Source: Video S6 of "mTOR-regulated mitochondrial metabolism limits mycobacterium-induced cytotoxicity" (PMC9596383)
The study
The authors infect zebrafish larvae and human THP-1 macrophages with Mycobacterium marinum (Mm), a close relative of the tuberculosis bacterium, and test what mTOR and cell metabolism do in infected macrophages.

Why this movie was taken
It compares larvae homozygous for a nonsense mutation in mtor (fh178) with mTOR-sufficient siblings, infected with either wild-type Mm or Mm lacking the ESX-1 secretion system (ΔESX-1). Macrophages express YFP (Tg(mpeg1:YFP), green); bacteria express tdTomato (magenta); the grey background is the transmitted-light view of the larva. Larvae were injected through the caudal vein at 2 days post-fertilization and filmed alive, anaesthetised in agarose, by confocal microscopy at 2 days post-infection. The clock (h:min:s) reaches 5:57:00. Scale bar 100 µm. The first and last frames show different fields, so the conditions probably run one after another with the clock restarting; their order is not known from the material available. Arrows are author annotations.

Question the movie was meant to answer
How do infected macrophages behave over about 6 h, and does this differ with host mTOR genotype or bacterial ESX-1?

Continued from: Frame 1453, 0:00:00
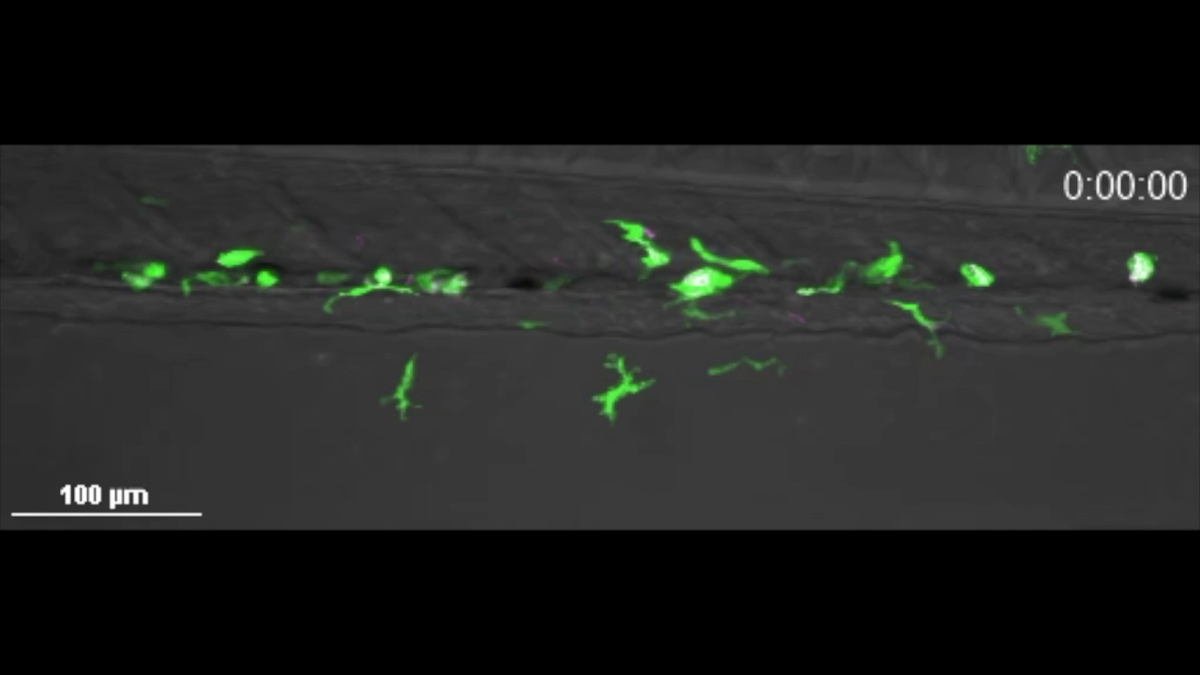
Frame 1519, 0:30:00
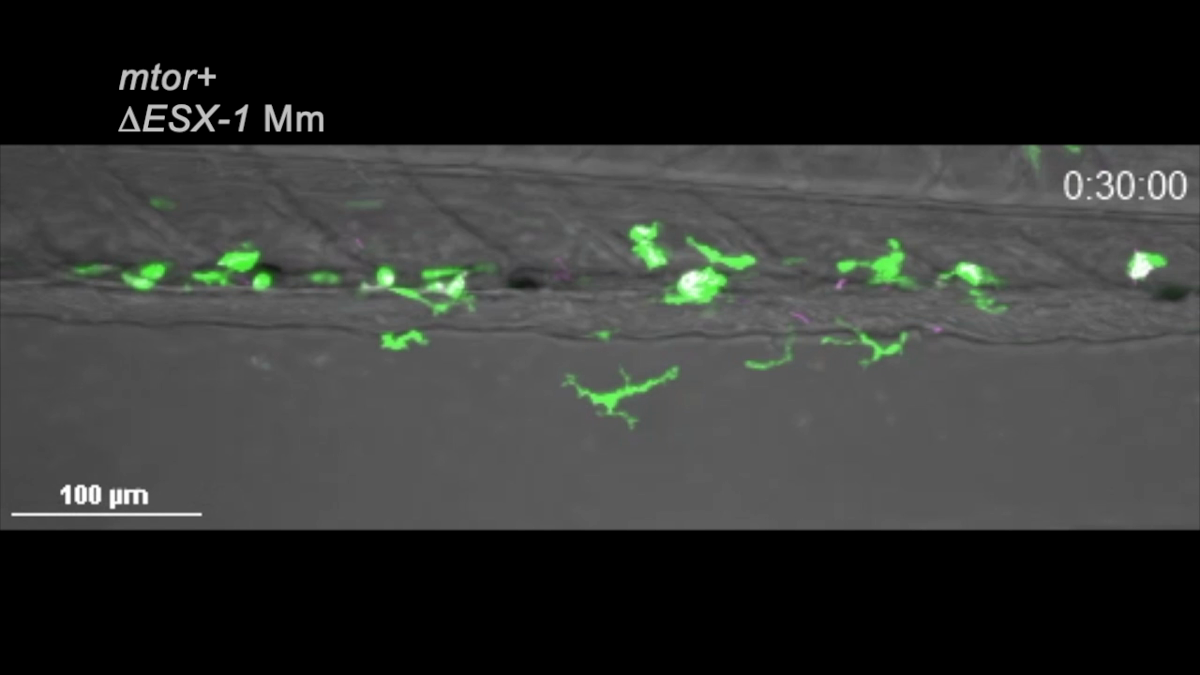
The label identifies this larva as mTOR-sufficient with ΔESX-1 Mm, so the host can use mTOR but the bacteria lack ESX-1, as suspected from the dispersed infection. Its infected macrophages hold their bacteria and remain active. The swollen mid-tail cell reshapes its edge while tdTomato stays within strong YFP. Its infected neighbour folds from an elongated form into a compact one, and the loaded cell further along arches, then flattens. Such reshaping without YFP loss points to living cells with working cytoskeletons, though 30 minutes says little about long-term survival.

Beneath a rounded infected cell near the vein, a thin macrophage process withdraws and another extends the opposite way by 18 min, toward an infected neighbour. In the fin, one macrophage shifts to the fin base while another stretches to about twice its length, consistent with patrol rather than clear recruitment.

Containment is not complete. Beside one vein macrophage, a tdTomato streak becomes exposed by 6–9 min as a YFP process draws back. At the fin base, a branched macrophage lies over a bacterial speck for the first 15 min, then crawls off and leaves it bare by 21 min. Both leave bacteria behind without visible host death, so exposed bacteria alone do not prove that a macrophage died.

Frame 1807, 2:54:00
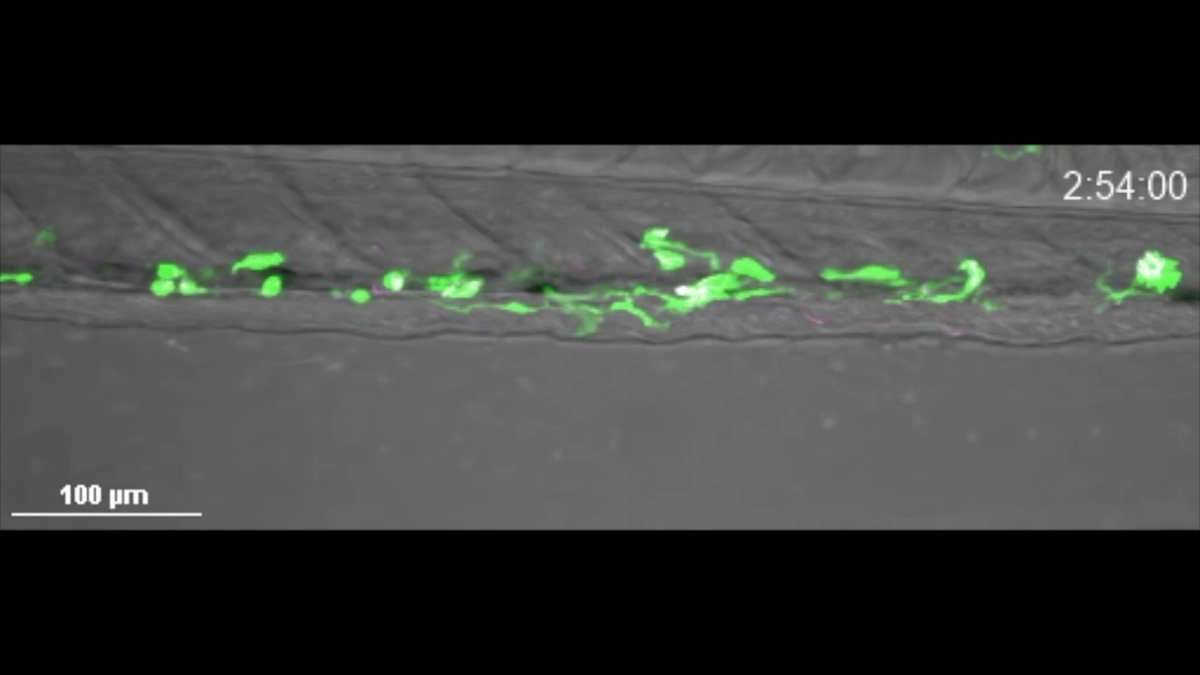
Macrophages keep the ΔESX-1 bacteria enclosed while the infected cells move and attract or meet neighbours. The swollen mid-tail host or group keeps tdTomato within strong YFP throughout and spreads along the vein by 2:30. Just above it, an infected macrophage extends a process of roughly 60 µm between 0:54 and 2:30, then draws it back by 2:54, so carrying bacteria has not disabled its cytoskeleton.

The loaded cell furthest along the vein stays compact until a YFP-positive cell appears beneath it at 1:42. YFP then broadens around the same bacteria into a lobed body by 2:54, which fits a macrophage joining it, although the host's own spreading could contribute. The fin empties by 2:30 as branched cells appear beside the mid-tail focus, so recruitment probably does not require ESX-1 or obvious host death.

Uptake is not automatic: a branched macrophage reaches an isolated tdTomato streak near the fin base at 0:54, yet by 1:18 it has gone and the bacteria remain. No infected cell clearly dies.

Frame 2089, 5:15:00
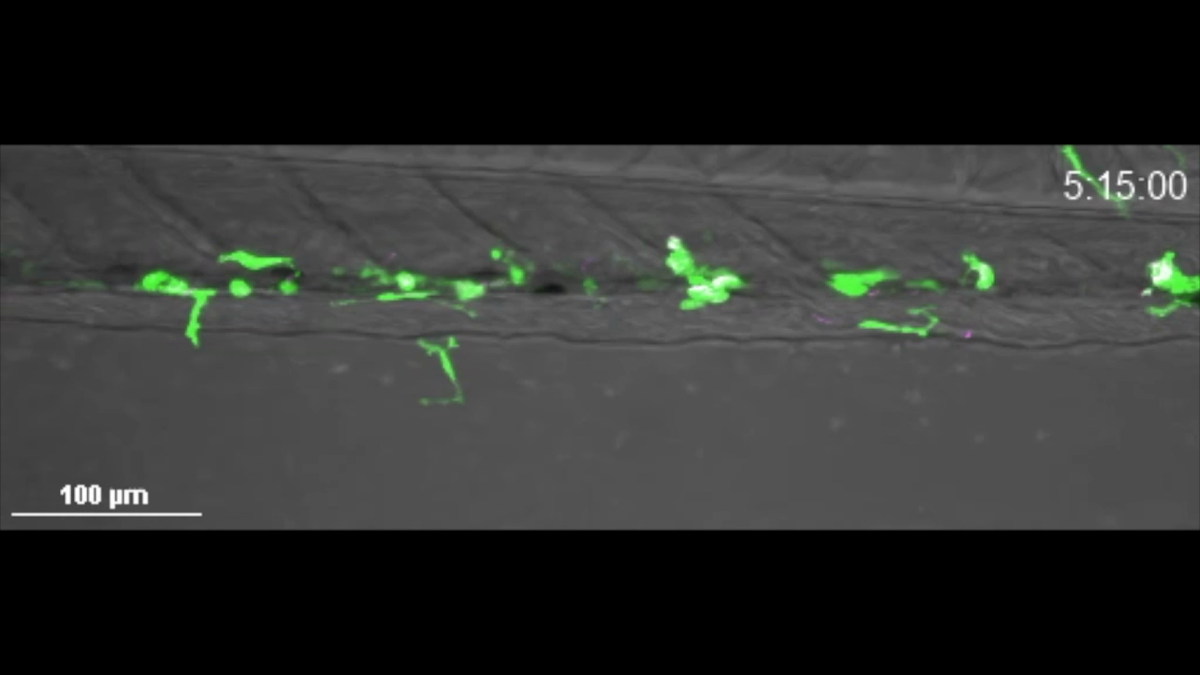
Macrophages still keep most ΔESX-1 bacteria under YFP-positive cover, and where cover slips it can return. In the infected cell above the mid-tail focus, tdTomato bacteria protrude from the YFP-positive body at 3:18–3:42. By 4:03 a broad, rounded YFP-positive body surrounds much of that area, and it narrows again by 5:15 with bacteria still at its tip. The host may have respread, or a neighbour may have taken over the bacteria; lasting release is not seen. This cell also comes into contact with the focus below, which draws in, sends out thin processes at 4:27 and retracts them.

Traffic is two-way. A macrophage without obvious bacteria leaves the focus by 3:42 and by 4:51 has probably joined another along the vein. Branched cells reoccupy the fin from 3:42, so its earlier emptying did not mark sustained recruitment. Several pass near the isolated tdTomato streak, yet it remains uncollected. No infected macrophage clearly dies.

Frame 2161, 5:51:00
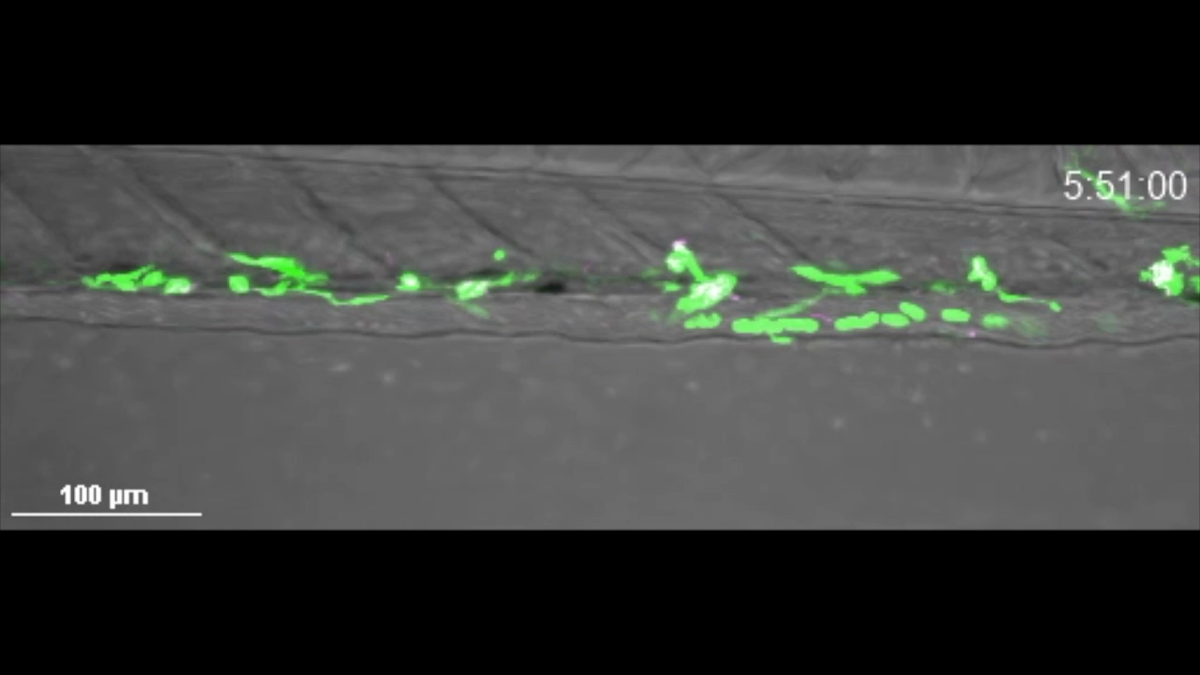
Macrophages keep the ΔESX-1 bacteria covered to nearly six hours while their neighbours patrol. The mid-tail focus and the loaded cell furthest along the vein retain strong YFP around tdTomato. The infected cell above the focus still has bacteria at its tip but loses no body, so no host clearly dies.

Uptake remains selective. A branched macrophage leaves the area near the isolated tdTomato streak, reaches a bacterial speck at the fin base by 5:21 and joins the vein by 5:33, leaving the speck behind. Another crawls beneath the mid-tail focus from 5:33 and moves on by 5:45. The fin macrophage withdraws from 5:27 and is gone by 5:51.

Rows of rounded YFP bodies flash along the fin base at 5:27 and 5:51. They resemble fragments, but the first row vanishes by 5:33, so each is probably one fast-drifting cell caught in successive focal slices, or several passing cells, rather than macrophage breakup.

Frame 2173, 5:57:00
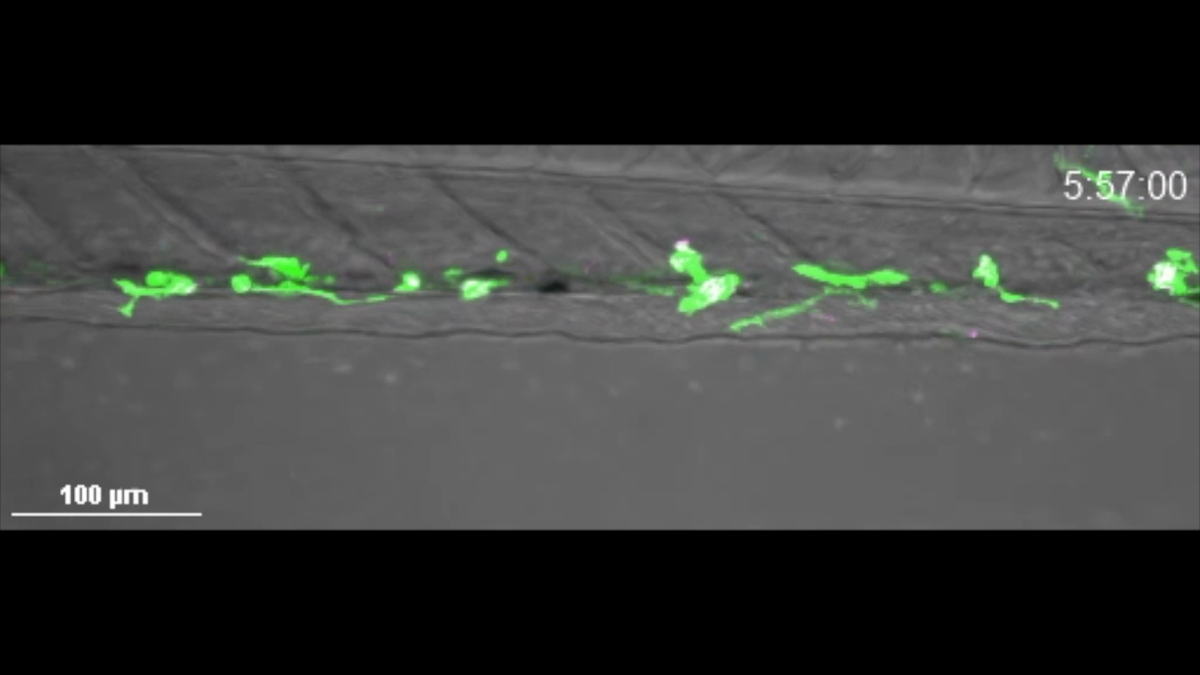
The ΔESX-1-infected macrophages complete the six hours with their bacteria still covered and no clear host death. The mid-tail focus and the loaded cell furthest along the vein keep strong YFP around tdTomato, and the infected cell above the focus still holds bacteria at its tip.

The row of YFP bodies in the fin is gone by 5:54 and leaves no debris, which further supports passing cells rather than macrophage breakup.

Patrol resumes in the same place. A dim macrophage, or a process of the elongated vein cell above it, reaches about 50 µm into the fin, forks at its tip by 5:54, then draws in one branch by 5:57, as expected if actin-driven protrusions probe before one is kept. It passes beside the isolated tdTomato streak without collecting it. Another macrophage near the vein pushes a branched process into the fin base.

Compared with the mTOR-deficient larva carrying wild-type Mm, host cover is far more stable here, but both genotype and strain differ, so this pair cannot separate their effects.

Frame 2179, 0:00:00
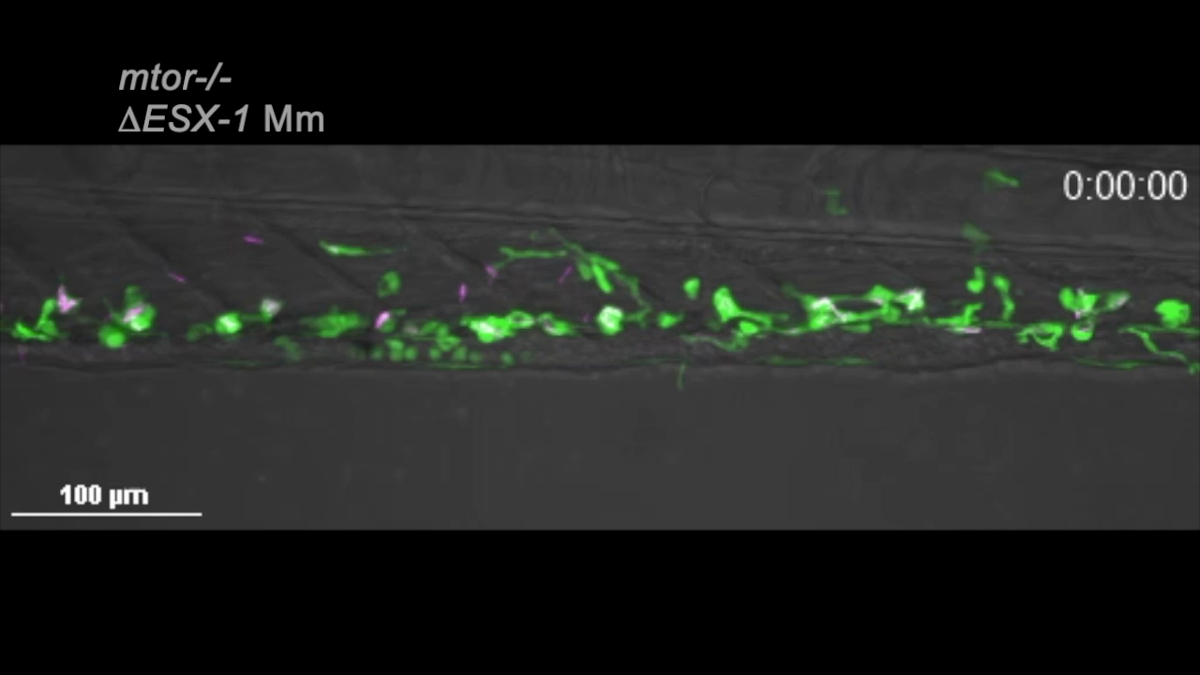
In this fourth larva, which lacks host mTOR and carries ΔESX-1 Mm, macrophages are plentiful along the caudal vein and cover most of the larger bacterial foci. Many rounded or branched hosts hold tdTomato within strong mpeg1:YFP, unlike the patchy cover in the mTOR-deficient larva with wild-type Mm. Losing mTOR therefore does not by itself leave the tail without macrophages or keep them from holding bacteria.

Cover is incomplete: short tdTomato streaks lie without obvious YFP over the muscle segments, and one larger patch near the vein is mostly exposed. These could be bacteria never collected, bacteria left by a host, or bacteria in dim or non-macrophage cells. Small, dim, rounded YFP bodies cluster between vein and fin. They could be macrophage fragments, but drifting cells caught in successive slices, as suspected in the previous larva, could look the same.

This larva supplies the missing comparison: if mTOR-deficient macrophages die mainly because of ESX-1, these hosts should keep their YFP.

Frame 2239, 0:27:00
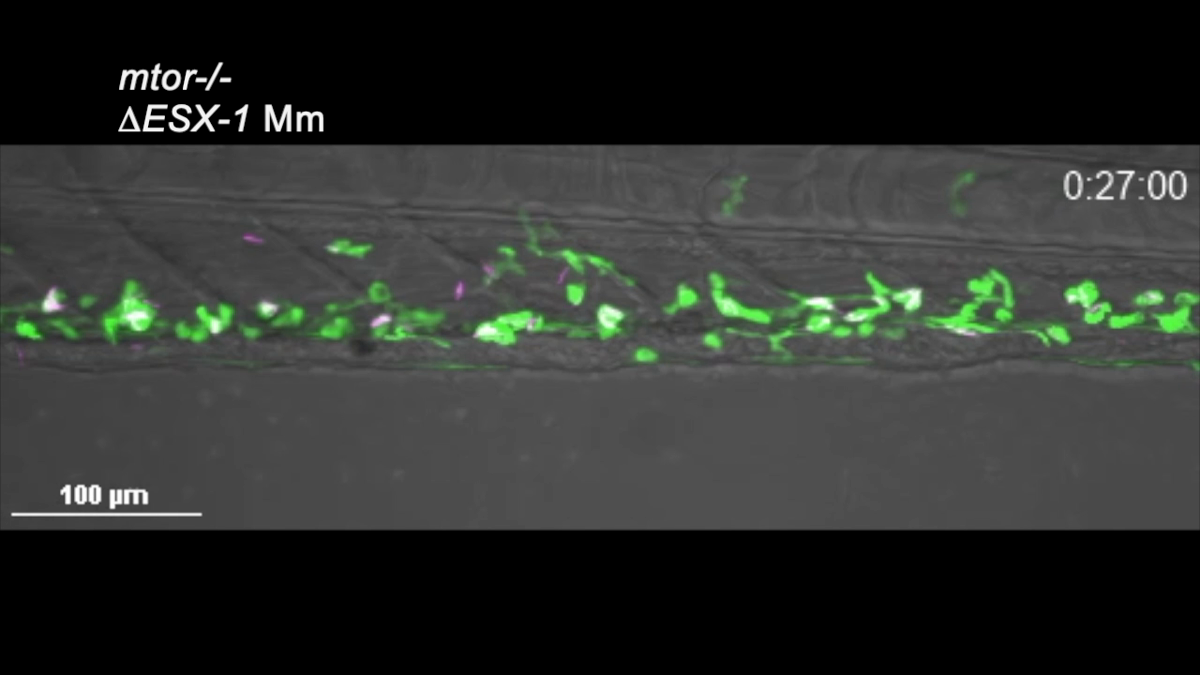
Without mTOR, macrophages carrying ΔESX-1 bacteria stay intact and mobile over this first half hour. Most larger foci keep tdTomato within strong YFP. Further along the vein, neighbouring infected hosts separate by 3 min, then press together and reshape without dimming, as expected of living cells with working actin. At 18 min a long, thin process reaches about 50 µm over the muscle from a cell beside another infected focus, then is no longer extended by 24 min. Neither mTOR nor ESX-1 is therefore needed for such protrusion, in either loaded cells or their neighbours.

The small, dim YFP bodies between vein and fin have mostly vanished by 3 min, leaving no debris, so passing cells now look likelier than macrophage fragments.

Thin macrophages crawl over the muscle and fin, yet two isolated tdTomato streaks above the vein stay uncollected, so uptake is selective here too. No host clearly dies, but in the mTOR-deficient larva with wild-type Mm the first host was lost only after nearly an hour.

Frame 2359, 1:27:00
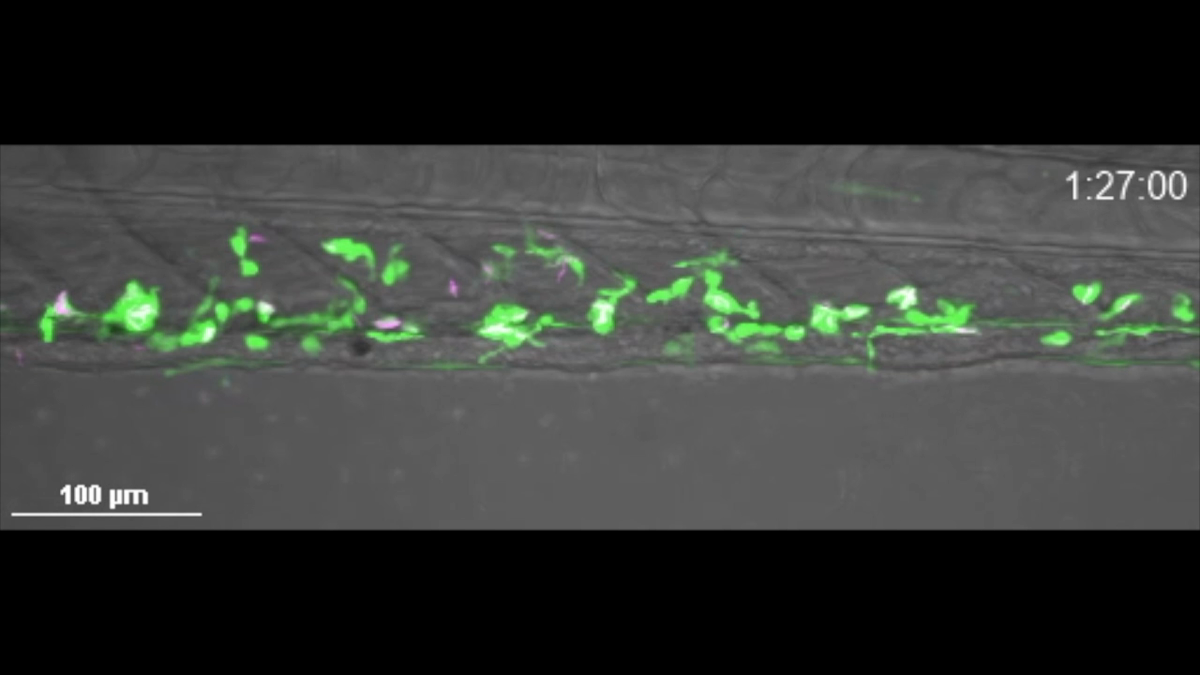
Without mTOR, macrophages still find ΔESX-1 bacteria and explore the tissue around them, but contact does not guarantee uptake. A macrophage appears over the muscle above the vein at 0:48. By 0:57 one lies beside the previously unattended tdTomato streak there, changing from compact to bilobed to round. By 1:27 a second macrophage has closed in behind it, yet the streak remains outside YFP. Poor recognition, a different tissue depth or incomplete engulfment could explain the delay.

Nearby, YFP-positive cells extend from the vein toward an infected cell over the muscle from 1:09. That body is broader and curved by 1:27, suggesting contact with a neighbour or its own spreading. Another macrophage sends a process across the fin, forks it at 1:18 and draws one branch back by 1:27.

Most loaded hosts keep strong YFP. At the far end of the vein a crowded group thins, more likely by dispersal than death, since its cells were reshaping and spreading first.

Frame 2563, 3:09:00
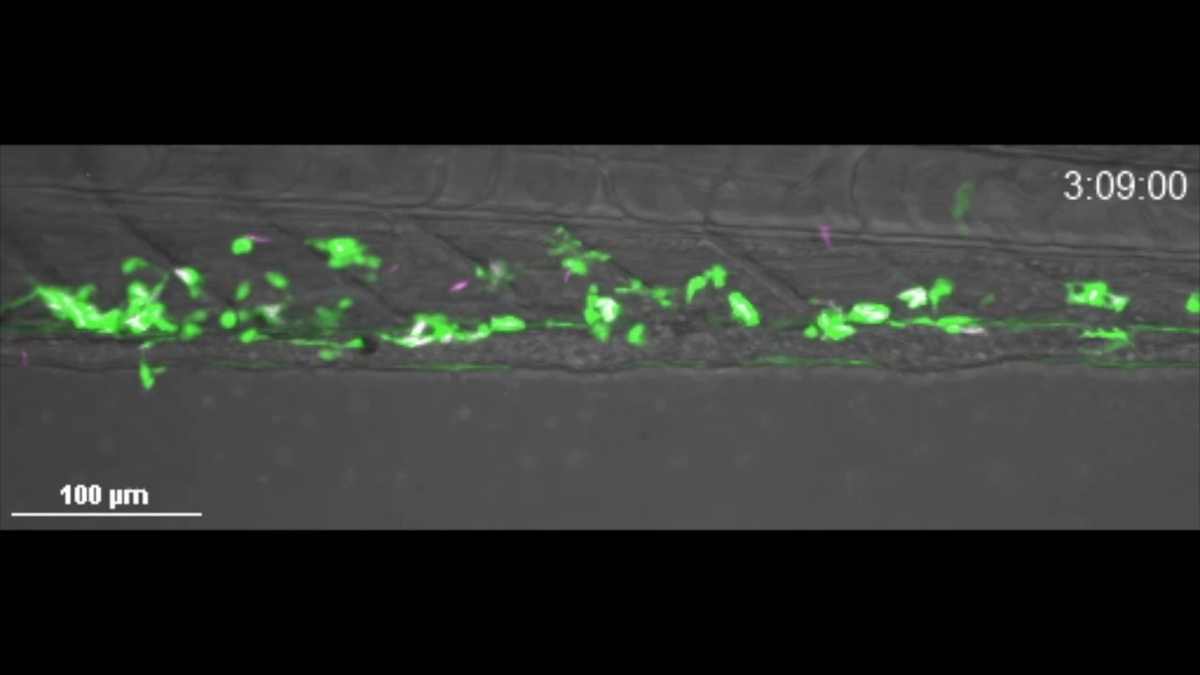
Without mTOR, macrophages holding ΔESX-1 bacteria gain cover around them past the times when hosts were lost in the mTOR-deficient larva with wild-type Mm. At the near end of the vein, a mostly exposed tdTomato patch acquires YFP by 2:00 and lies within a broad YFP-positive body by 2:36, which reaches the neighbouring infected group by 3:09. The exposed patch beside the vein also meets YFP from about 2:20. Uptake or arriving macrophages fit both; a host respreading is possible.

Carrying bacteria does not immobilise these cells: a small host with tdTomato at its edge appears above the near group by 2:54. In the fin, a macrophage stretches about 70 µm at 1:42 and is largely gone by 2:00.

Contact still does not guarantee uptake. At 1:51–1:54 a macrophage grips an isolated streak above the vein, then by 1:57 leaves it bare and turned to a new angle, so it pulled on the bacteria without keeping them. The streak over the muscle is touched repeatedly but never enclosed. Another, without YFP, appears further dorsally at 2:18, perhaps coming into focus or carried by a non-macrophage cell. No host clearly dies, which favours an ESX-1 contribution to the earlier losses, though each condition is one larva.

